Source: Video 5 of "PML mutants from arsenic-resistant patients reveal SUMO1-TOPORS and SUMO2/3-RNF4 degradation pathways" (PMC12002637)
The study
Arsenic is used to treat acute promyelocytic leukemia and acts on the PML protein, which is found in non-membranous nuclear structures called PML nuclear bodies. Some patients relapse with arsenic-resistant disease and carry missense mutations in PML. The authors put YFP fusions of wild-type PML-V or of two patient mutants (A216T, L217F) into human U2OS cells lacking their own PML, and film them with or without 1 μM arsenic.

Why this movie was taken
It is the untreated (no arsenic) recording of cells expressing the L217F mutant, the control for the matching arsenic-treated movie. Single panel, several cells in the field. Green is YFP-PML-V L217F; bright spots are PML bodies. No DNA or cell-outline marker is shown. Frames are maximum intensity projections of deconvolved stacks (5 planes, 2 µm apart), taken at 15-min intervals over 15 h at 37°C. No clock is printed. Scale bar 5 µm.

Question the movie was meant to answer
Without arsenic, how do the number, size and brightness of L217F PML bodies behave over 15 h?

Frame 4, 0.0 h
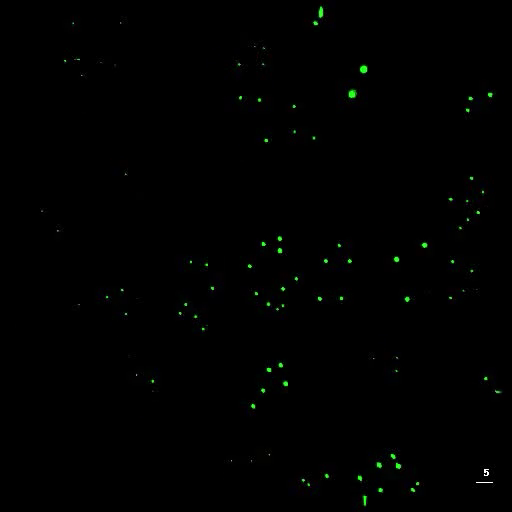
PML is a scaffold protein whose RBCC region (RING, two B-boxes and a coiled coil) lets it oligomerise into nuclear bodies. These membraneless structures exchange PML with the nucleoplasm and, through SUMO attached to PML, recruit partner proteins. In wild-type PML, arsenic is known from other work to engage B-box 2 cysteines close to residue 217, making PML less soluble and driving SUMOylation, RNF4-dependent ubiquitination and degradation. L217F lies in this region and comes from resistant disease. Because these cells lack endogenous PML, their bodies are built on the YFP-tagged mutant alone. With no arsenic added, the recording asks how stable those bodies are by themselves.

At the start, L217F clearly still assembles: most cells hold compact, separate bodies in loose groups of about three to ten, each group probably marking one nucleus, though no DNA marker confirms this. Many bodies are about 1 µm across. Cells differ widely, some with only faint specks and one apparent pair of bodies exceeding 2 µm, probably reflecting unequal expression, cell-cycle stage or past fusion. The dark space between bodies suggests PML is concentrated in them, but a dim soluble pool could fall below the display threshold. One frame cannot show turnover or exchange.

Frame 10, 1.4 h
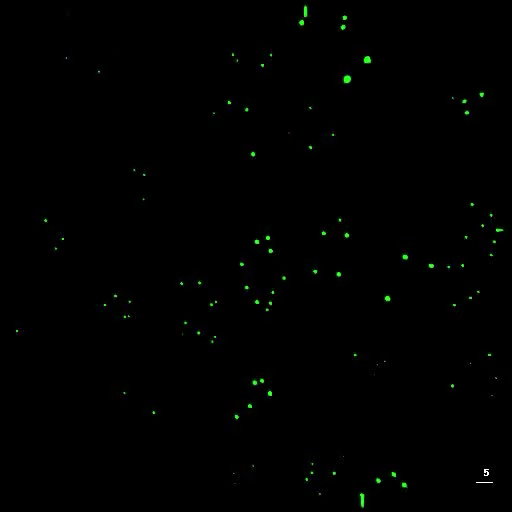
The L217F bodies last as discrete structures without arsenic, with no sign of collective dispersal or clearance. The central cell keeps all ten bodies and the cell below it all five. The two largest bodies stay separate and similar in size, at about 2.1-2.6 µm. Either balanced gain and loss of PML or very slow exchange would hold them steady; PML-V is the slowest-exchanging isoform in other cells (PMC2854101), but the recording does not measure turnover.

Most of the movement belongs to whole nuclei. The five-body group travels about 6 µm together, and a trio of large bodies turns by roughly 40° while its spacing changes only modestly. This strengthens the reading that each group shares one nucleus; the bodies are probably held in place by surrounding chromatin while the nucleus turns and the cell migrates. Smaller internal shifts also occur: two bodies in the five-body cell draw closer without merging.

Cells at the field edge carry bodies in and out of view, so missing ones there are not evidence of degradation. Faint specks come and go in dim cells, more likely from focus and threshold than from assembly or loss.

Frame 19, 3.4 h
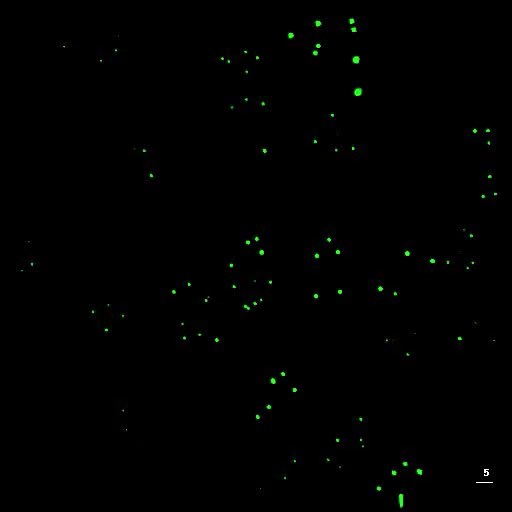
The L217F bodies remain stable without arsenic, and traceable nuclei keep their sets. The central nucleus retains its ten main bodies, although two in its lower cluster now nearly touch, which could be contact or overlap in projection. An eleventh small body emerges between its upper and lower clusters at 2.5-2.7 h, then fades almost to nothing by 3.4 h, as a body moving through the focal depth would; new assembly is less likely for something so unsteady. In the five-body cell below, the two bodies that had approached each other move apart again, from about 2 to 3.5 µm. Proximity alone therefore does not make mutant bodies fuse; chromatin probably limits their contact.

The two largest bodies keep their size while their axis turns about 50°, all of it by 2.5 h. Their spacing then widens slightly, consistent with a nucleus rotating and perhaps tilting. Near a large body right of centre, a smaller one appears, vanishes and returns, favouring focus over new assembly or fission. Cells entering at the upper edge and moving along the right edge change local counts, so these are not evidence of assembly or clearance.

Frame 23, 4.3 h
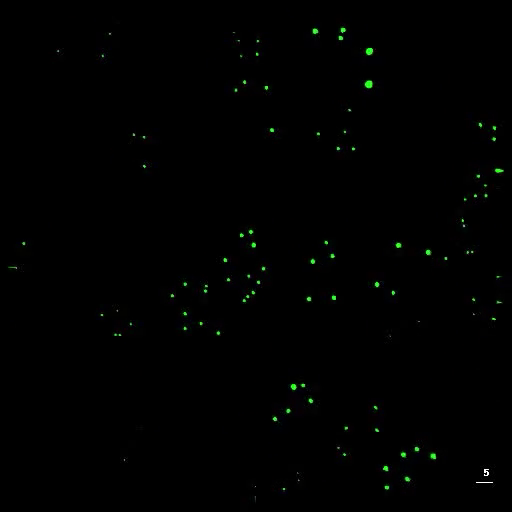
The L217F bodies still show no collective loss without arsenic. The central nucleus keeps its ten, and the small eleventh body that had almost faded returns by 3.6 h and stays steady; because it came and went before, refocusing explains it better than new assembly. The nearly touching lower bodies now stand apart in a short row, so the mutant bodies approached without fusing, or only overlapped in projection. The two largest bodies keep their size and spacing. The five-body nucleus travels about 6 µm and turns slightly, while its largest body and nearest neighbour draw closer but remain separate.

Below it, two specks once about 2 µm apart become a single body by 3.9 h, which persists. Fusion is possible, but overlap or focus loss could look the same. In a dim cell at left, one body drops out of view and a close pair appears in its place; the gap means fission cannot be inferred.

Other count changes come from migration: three bodies leave past the upper edge, while the lower-right nucleus moves inward and reveals a sixth. Its rod-like body becomes round once clear of the edge, so the stretching was an edge artefact.

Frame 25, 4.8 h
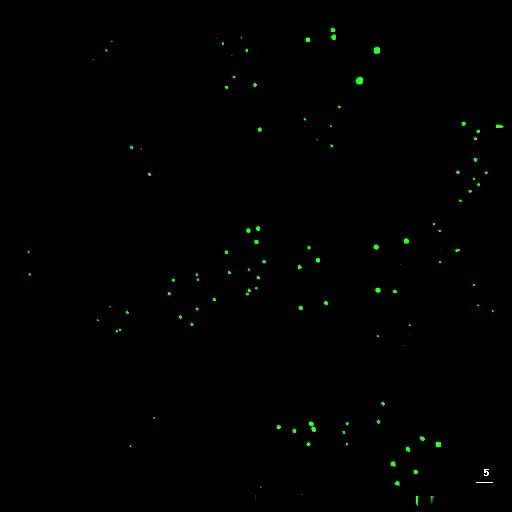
The L217F nuclei mostly turn in this interval, and they carry their bodies with them. Four large bodies right of centre rotate almost 30° as one nearly rigid array, so they probably share a nucleus. The left-central nucleus also turns, by a little under 20°, and keeps its eight bodies. In the two-large-body cell the axis swings about 30°, mainly in the last 15 min, while spacing stays near 10 µm. Whole-nucleus rotation, probably driven by the cytoskeleton, explains this better than bodies moving independently.

The five-body nucleus first moves about 4-5 µm, then turns roughly 40°. Its largest body and nearest neighbour now lie under 2 µm apart but remain two. The array also narrows, which suggests tilting, so this closeness may be partly projection. The largest body also looks smaller, and focus could account for that.

The central and lower-right nuclei keep their sets. A body near the lower edge fades almost completely within 15 min; focus loss is likelier than degradation, since neighbouring cells show no comparable loss.

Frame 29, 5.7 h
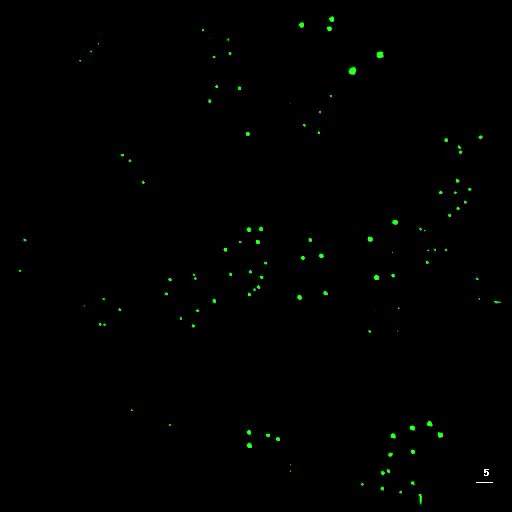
The L217F bodies can probably still fuse without arsenic. In the five-body nucleus near the bottom of the field, the largest body and its neighbour, last seen under 2 µm apart, become a single large body by 5.0 h, which carries roughly the signal the two held together at 4.5 h. Four bodies remain throughout, even as the nucleus turns about 180° in total and travels roughly 12 µm. Persistence through such different orientations makes overlap less likely and weakens my earlier projection reading. Liquid-like coalescence would explain it, conserving PML while lowering the count. Closeness alone is still not enough: the central nucleus's lower bodies nearly touch at 5.0 h, then separate again. That nucleus also shows a new, faint body in its upper part from 5.5 h, through assembly or a rise into focus.

The two largest bodies stay similar in size while their axis swings roughly 55° and partly returns, indicating reversible nuclear turning. The upper-right group moves inward with all eleven bodies.

Two small groups near the bottom vanish from their positions between 5.0 and 5.5 h. Cell rounding, migration or focus loss could explain this, as could real disassembly; intact neighbours argue against general clearance.

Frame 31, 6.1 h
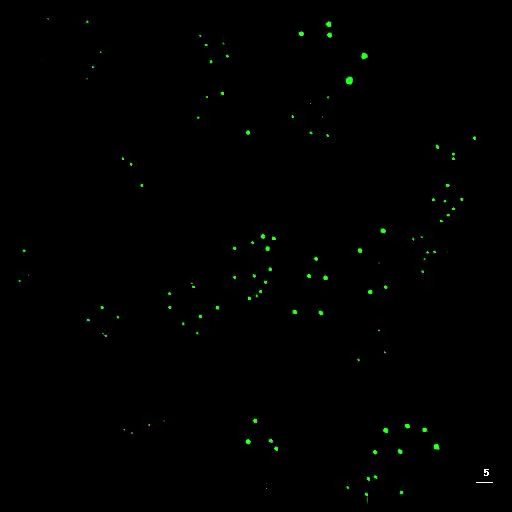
The L217F bodies stay assembled without arsenic, and traceable nuclei keep or add to their sets while moving and turning. In the central nucleus, the faint body in the upper cluster brightens to a steady level by 5.9 h, giving twelve. Its neighbours keep their own signal, so it more likely assembled from soluble PML or rose into focus than split from one of them. The product of the probable fusion persists: its nucleus still holds four bodies. Its two largest bodies spread from about 4 to 6.5 µm by 5.9 h, while the smaller pair keeps its spacing and turns about 30°. Tilting of the nucleus or local chromatin deformation could explain this uneven change.

Contact again need not lead to fusion. In the left-central nucleus, a close pair merges into one elongated spot at 5.9 h but shows as two at 6.1 h, so it probably only overlapped or briefly touched.

The axis of the two largest bodies swings by roughly 35°, almost entirely in the last 15 min, without obvious shrinkage. The four large bodies right of centre and the five beside them shift about 4-5 µm as groups, consistent with migration. Losses at the lower and right edges follow movement toward those borders, so they do not indicate degradation.

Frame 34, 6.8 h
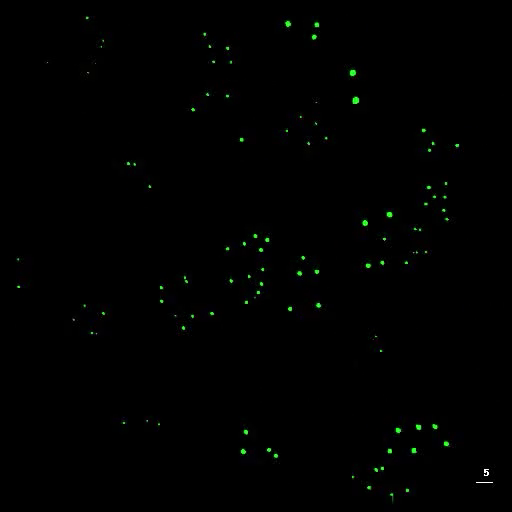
The L217F bodies persist without arsenic, and neighbouring nuclei turn independently while carrying them. In the right-hand group of eleven, the upper four bodies rotate about 40° one way while the lower seven rotate roughly 45° the other way. These are therefore probably two nuclei lying side by side. A close pair among the upper four opens from about 1.5 to 2.2 µm, so contact can again reverse without fusion.

The two largest bodies swing roughly 45° as a pair, almost entirely after 6.6 h, without clear shrinkage. The four large bodies right of centre move about 6 µm and turn slightly, while a faint body among them brightens, more likely by coming into focus than by assembling.

The nucleus with the probable fusion product keeps four bodies, and the central and left-central sets are intact. In a dim cell below the centre, specks vanish at 6.6 h but two or so reappear by 6.8 h, favouring focus over degradation.

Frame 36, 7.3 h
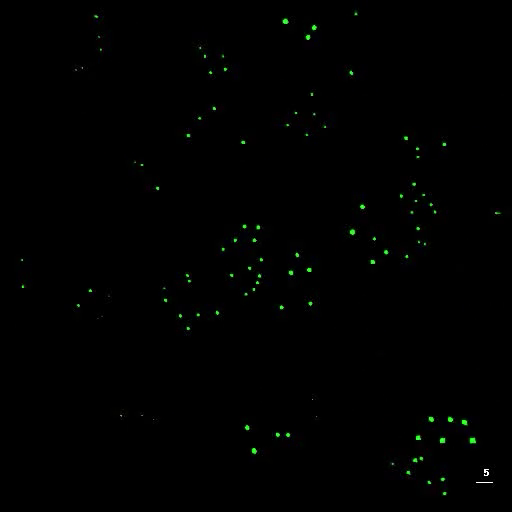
The cell with the two largest L217F bodies changes most and may be entering or passing through mitosis. Its bodies turned together until 6.8 h at undiminished size, but both are gone at 7.0 h; at 7.3 h one smaller body, with about a third of the former signal, lies near the old upper position. A second body that becomes visible about 17 µm away sits at the field border, so a neighbour entering could supply it. Rounding could lift bodies out of the imaged depth, or the mutant could truly disperse as the nuclear envelope breaks down; without DNA I cannot tell. Neighbours show no matching clearance, so the change belongs to this cell.

Elsewhere the bodies persist. In the dim nucleus just below the right-hand seven, two bodies about 1.2 µm apart become one brighter spot at 7.0 h that is still single at 7.3 h, a possible fusion. The lower-right six travel about 10 µm together, and the large bodies right of centre turn roughly 30-50°. The nucleus with the probable fusion product keeps four. In the central set, the upper five turn about 20° while the lower seven barely turn, so my "central nucleus" may be two adjacent nuclei.

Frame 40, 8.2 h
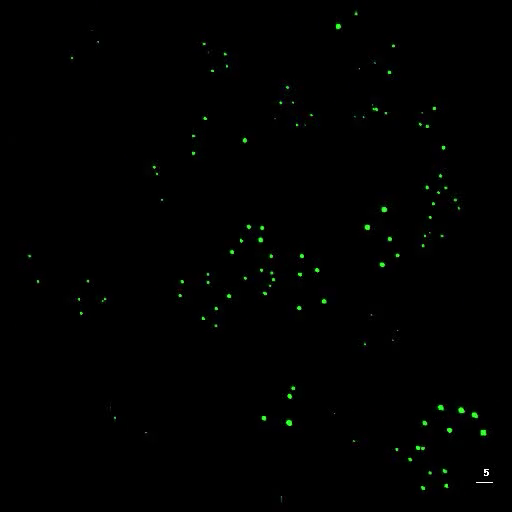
The suspected mitosis now has stronger support. Where the two largest L217F bodies vanished at 7.0 h, few bodies remained through 7.7 h. By 8.0 h about six small ones are visible, and by 8.2 h two neighbouring clusters of roughly four or five, some 14 µm apart. Two daughter nuclei rebuilding PML bodies would fit this pattern and the delay of about an hour. Known mitotic PML bodies lose SUMO and Sp100 and aggregate into fewer, larger bodies, but disrupting B-box 2 abolishes those aggregates while sparing interphase bodies (PMC6721746). L217F lies in B-box 2, so its bodies may truly disperse at division rather than merely leave focus. A migrating or refocusing cell remains possible without DNA.

Elsewhere the bodies persist without arsenic. The fusion product's nucleus turns about 65°, mostly by 8.0 h, and moves roughly 10 µm with all four bodies. In the left-central eight, the lower four turn about 35° while the upper four do not follow, so this may also be two nuclei. Specks emerge gradually below the large bodies right of centre, by assembly or refocusing. Large bodies at the upper edge decrease, but exit and fusion cannot be separated there.

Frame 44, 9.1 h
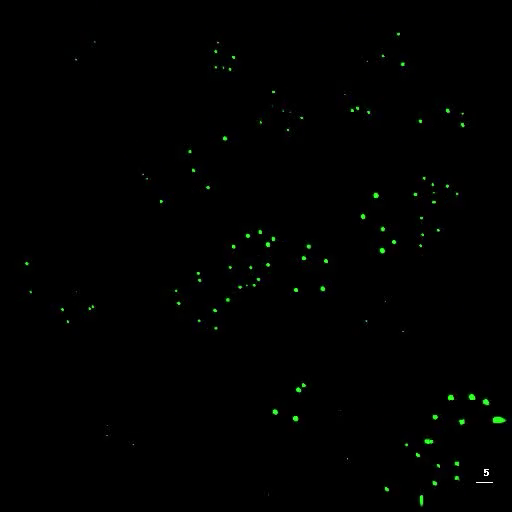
The L217F bodies remain assembled without arsenic, and nuclear turning drives most of the rearrangement. The right-hand eleven are now the seven bodies already followed plus four in the dim nucleus just below them; the former upper four form a separate array above. That array turns about 110°, roughly half of it by 8.4 h, while its long axis stays near 12 µm. A body that looked separate from the cluster follows the same rotation, so it probably shares that nucleus. A close pair within the array becomes a single spot at 9.1 h, but a dim body appears about 3 µm from the far member at the same time, so the array still shows four. Fusion with another body coming into focus would explain this, and so would one member of the pair shifting away; coalescence is not shown.

In the central set, the lower seven turn about 40°, mostly after 8.9 h, while the upper five turn less, which again suggests two nuclei. The earlier probable fusion product's nucleus keeps four bodies, although its smaller pair closes to about 2 µm. The lower-right six move about 4 µm together. Below them, a pair touches, separates and touches again, so contact remains reversible.

The large body at the upper edge leaves the field by 9.1 h while others enter from below; these count changes reflect migration, not degradation.

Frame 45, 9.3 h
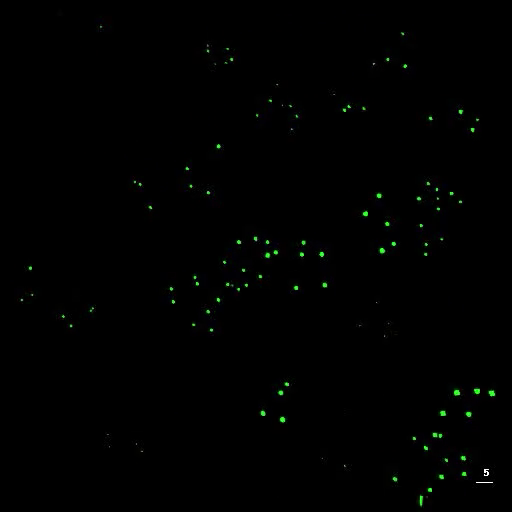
The L217F bodies again touch without fusing, and none of the traceable nuclei loses its set. Below the lower-right six, the touching pair opens into two bodies about 1.5 µm apart. In the nucleus with the earlier fusion product, the smaller pair spreads from about 2 to 3 µm while the nucleus moves 4-5 µm, keeping all four bodies. In the array above the right-hand eleven, the former close pair still shows as one spot after roughly 10° more turning, but the dim extra body also stays, a little brighter, so the array keeps four and a second fusion is not established.

In the central set, the upper five and lower seven turn about 25° in the same direction and swing around each other by a similar angle, almost as one rigid array. This weakens my two-nuclei reading; one nucleus that sometimes deforms, or two tightly apposed nuclei, would fit.

The lower-right groups shift about 2-3 µm together, probably as neighbouring cells migrate. The body at the right edge leaves view while others enter from below, so neither change means degradation or assembly.

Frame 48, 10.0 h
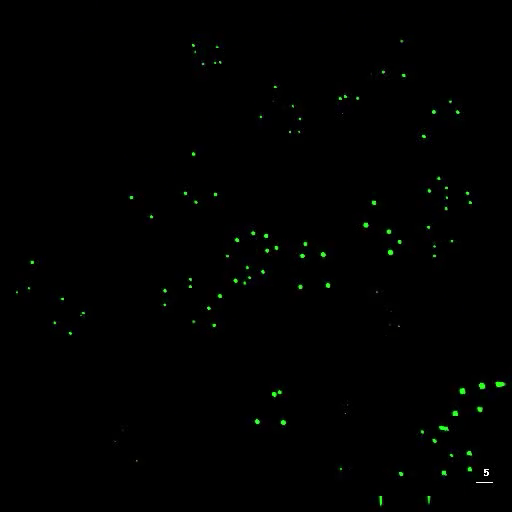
The L217F bodies persist without arsenic, and close contacts may be lowering their number in some nuclei. In a cell left of centre, a pair about 1.5 µm apart becomes one body by 9.5 h and remains one, visibly brighter than either member. In the central set's lower seven, four bodies in a row become three by 10.0 h, the leftmost now larger. Coalescence would explain both, though a single late frame cannot exclude overlap in the second. The array above the right-hand eleven is weaker evidence: its former pair stays one spot while the array turns about 55°, half of it by 9.5 h, but the dim body that appeared as the pair closed brightens and persists, so the array still counts four.

Proximity does not ensure merging: in the older fusion product's nucleus, the smaller pair closes from 3 to about 1.6 µm by 9.5 h but remains two, while the larger pair spreads. That uneven change suggests nuclear tilt or deformation. A lower-right pair now joins into an elongated spot whose outcome is open. Count changes at the lower edge follow migration.

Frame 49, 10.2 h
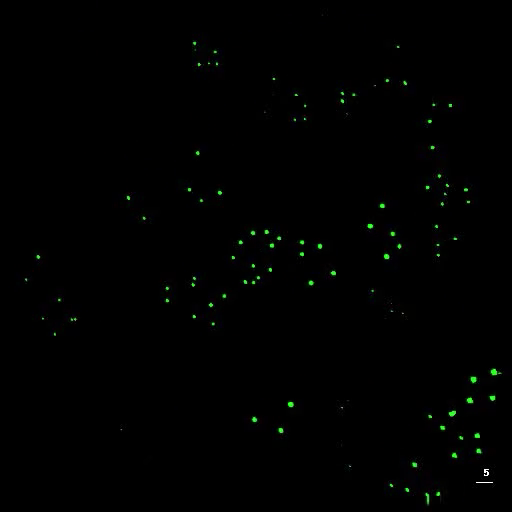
L217F bodies probably continue to coalesce without arsenic, lowering their count while conserving PML. In the nucleus with the older fusion product, the smaller pair, about 1.6 µm apart at 10.0 h, is now one larger body, leaving three. The nucleus turned only about 20°, so overlap in this single frame remains possible. In the lower-right group, the elongated body becomes shorter and two-lobed as the group moves about 5 µm. Fusing droplets rounding up under surface tension would look like this, but turning of a touching pair could also shorten it.

The row in the lower central set stays at three, so its shortening holds. The array above the right-hand eleven turns roughly another 30° and still shows four bodies, the dim one now about 5 µm from its nearest neighbour, so its total has not fallen. Just right of the central set, five large bodies rotate about 20° together, keeping their spacing, which suggests one nucleus.

Bodies appearing at the lower edge enter as cells migrate, so they are not new assembly.

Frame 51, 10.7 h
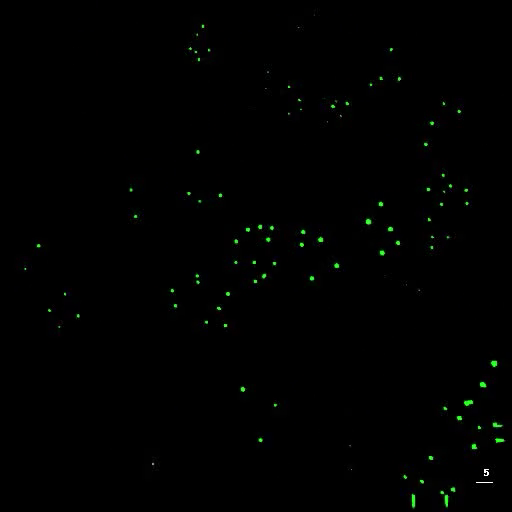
The cell that carried the older fusion product may now be entering mitosis. Its three L217F bodies draw together at 10.5 h, the upper two only about 6 µm apart, then spread to as much as 16 µm by 10.7 h and look smaller, especially one. Cell rounding followed by nuclear envelope breakdown, releasing bodies from chromatin confinement, would fit and echoes the earlier suspected mitosis. Nuclear tilt and focus remain possible without DNA. The count staying at three supports the smaller pair's fusion.

Close bodies elsewhere continue to combine: in the lower central set, two of the three in the row nearly touch at 10.5 h and are one brighter body by 10.7 h, so coalescence is likely there, with overlap not excluded. A far-left pair shows as one spot by 10.5 h, but it has alternated between one spot and two before, so overlap or reversible contact is at least as likely as fusion.

The two-lobed lower-right body lengthens again, so my droplet-rounding reading now looks weaker than two bodies still touching. Its neighbours leave past the right edge by migration, not degradation.

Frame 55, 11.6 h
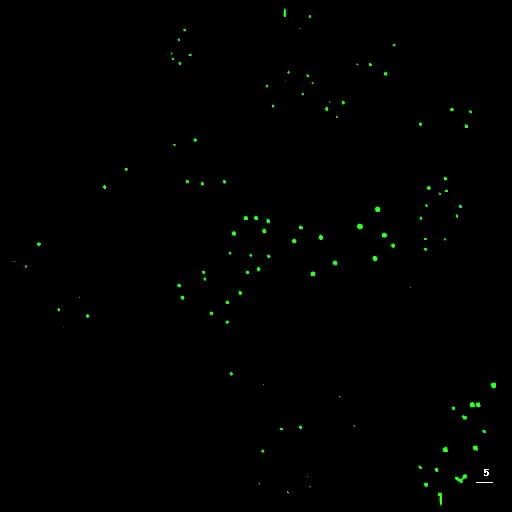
The cell suspected of entering mitosis now supports that reading. Its three bodies are gone at 11.1 h, two return by 11.4 h, and by 11.6 h four clear bodies and a faint speck lie there, up to about 24 µm apart. One body and the speck sit apart from the other three, as two daughter nuclei inheriting or rebuilding L217F bodies might look. The returning bodies are smaller than the old fusion product, though focus could contribute. Faint specks further down could be reassembly or another cell coming into view.

The two-lobed lower-right body opens by 11.1 h into two bodies about 1.7 µm apart that stay separate, so its bodies touched without fusing. Nearer the lower edge, two touching bodies and a third beside them join into a bent spot whose outcome is open.

The lower central set holds at five, which supports its fusions. The array above the right-hand eleven turns about 30° and keeps the four bodies it has shown all along, so it gives no evidence for a fall in number. The five large bodies beside the central set turn and swing back, another reversible nuclear rotation. Interphase bodies thus remain stable without arsenic.

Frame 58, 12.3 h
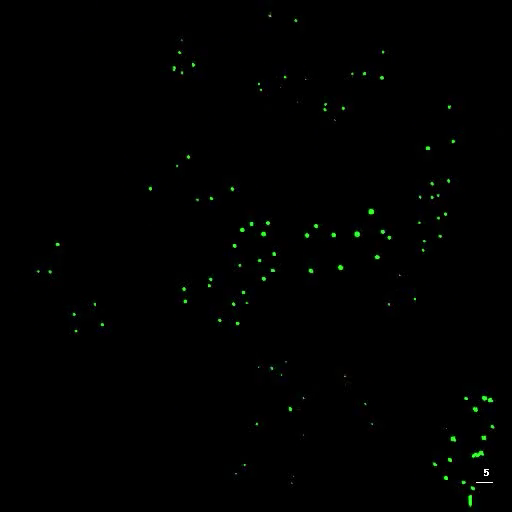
L217F bodies are probably reassembling in the cell that I read as passing through mitosis. Small bodies accumulate by 11.8 h, and by 12.3 h two loose groups of about four lie roughly 13 µm apart, fitting two daughter nuclei. One earlier body has no clear counterpart, so reassembly from soluble PML and redistribution of inherited bodies both remain possible. Faint bodies also appear gradually below the large bodies, by assembly or refocusing.

Near the lower edge, the bent body resolves into a row of at least three touching lobes that do not round up over about 45 min, and the nearby pair also touches without merging. Contact between mutant bodies is therefore not fast, liquid-like fusion every time.

Above the right-hand eleven, the array turns about 110°, mostly by 11.8 h, and goes from four bodies to three; fusion, overlap or focus could explain this. In the upper-left group, a close pair shows as one spot at 11.8 and 12.3 h, through overlap, contact or fusion. The central ten and right-hand eleven keep their counts, so there is still no general clearance.

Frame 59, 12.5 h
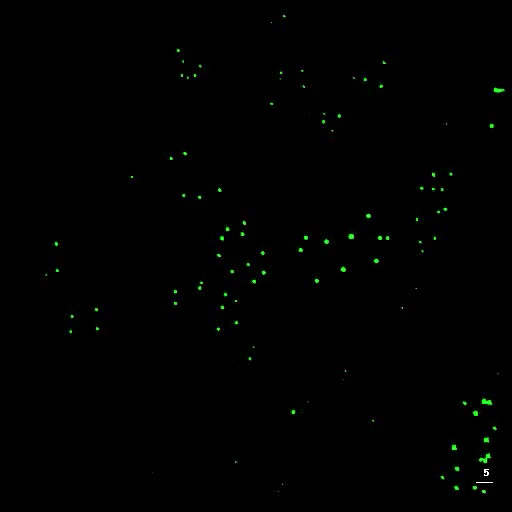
The array above the right-hand eleven is the only large L217F set to disappear here. Its three bodies are gone from their place within 15 min, and two bodies, one stretched by the image border, sit some 12 µm nearer the right edge. Fast migration would explain this, as would another cell entering while this one passes into mitosis, with the same one-interval loss seen in the two earlier suspected divisions. Degradation is unlikely, since the eleven bodies just below it all persist.

In the central set, upper and lower fives turn about 15° and swing around each other equally, which favours one nucleus over my two-nuclei reading. The five large bodies beside it turn about 20° the same way, perhaps through mechanical coupling between neighbours.

In the presumed daughters, visible bodies fall from about eight to four, so reassembly is not yet steady, although these dim bodies may have left focus. In the upper-left group, the spot that had looked single opens into two again, so those bodies only touched or overlapped. Near the lower edge, the lobed row bends further and its neighbouring pair still touches; neither rounds up, again arguing against rapid liquid-like fusion.

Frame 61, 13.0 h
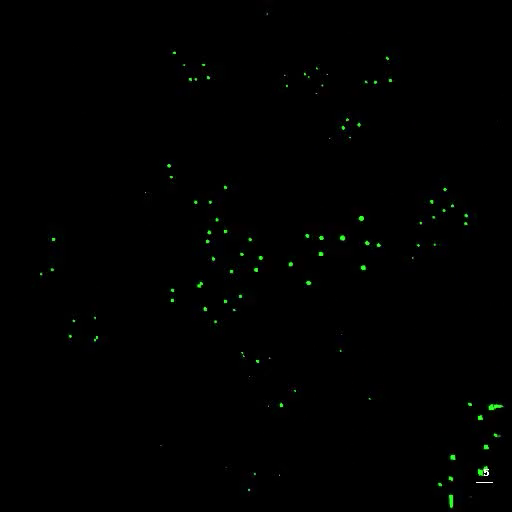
Neighbouring nuclei turn independently, and their L217F bodies ride along without any general loss. The central ten rotate about 25-30° as one array, again favouring a single nucleus. The five large bodies beside them turn about 65° the opposite way, mostly by 12.7 h, and the five just below the central set turn roughly 60° in that same opposing direction. This weakens my suggestion of coupled neighbours. In the right-hand eleven, the upper seven rotate roughly 45° while the lower four turn slightly the other way, which supports two nuclei.

Contacts remain reversible or undecided: a pair left of the central set now touches as a two-lobed spot, while the far-left pair that had shown as one spot since 10.5 h is a close doublet again. It occupies the same corner of its four-body array, so it had overlapped or touched rather than fused for good.

Below the central set, in what I take to be the presumed daughters, visible bodies return from about four to eight only after 12.7 h, by reassembly or refocusing. Large bodies at the right and lower edges probably leave by migration rather than degradation.

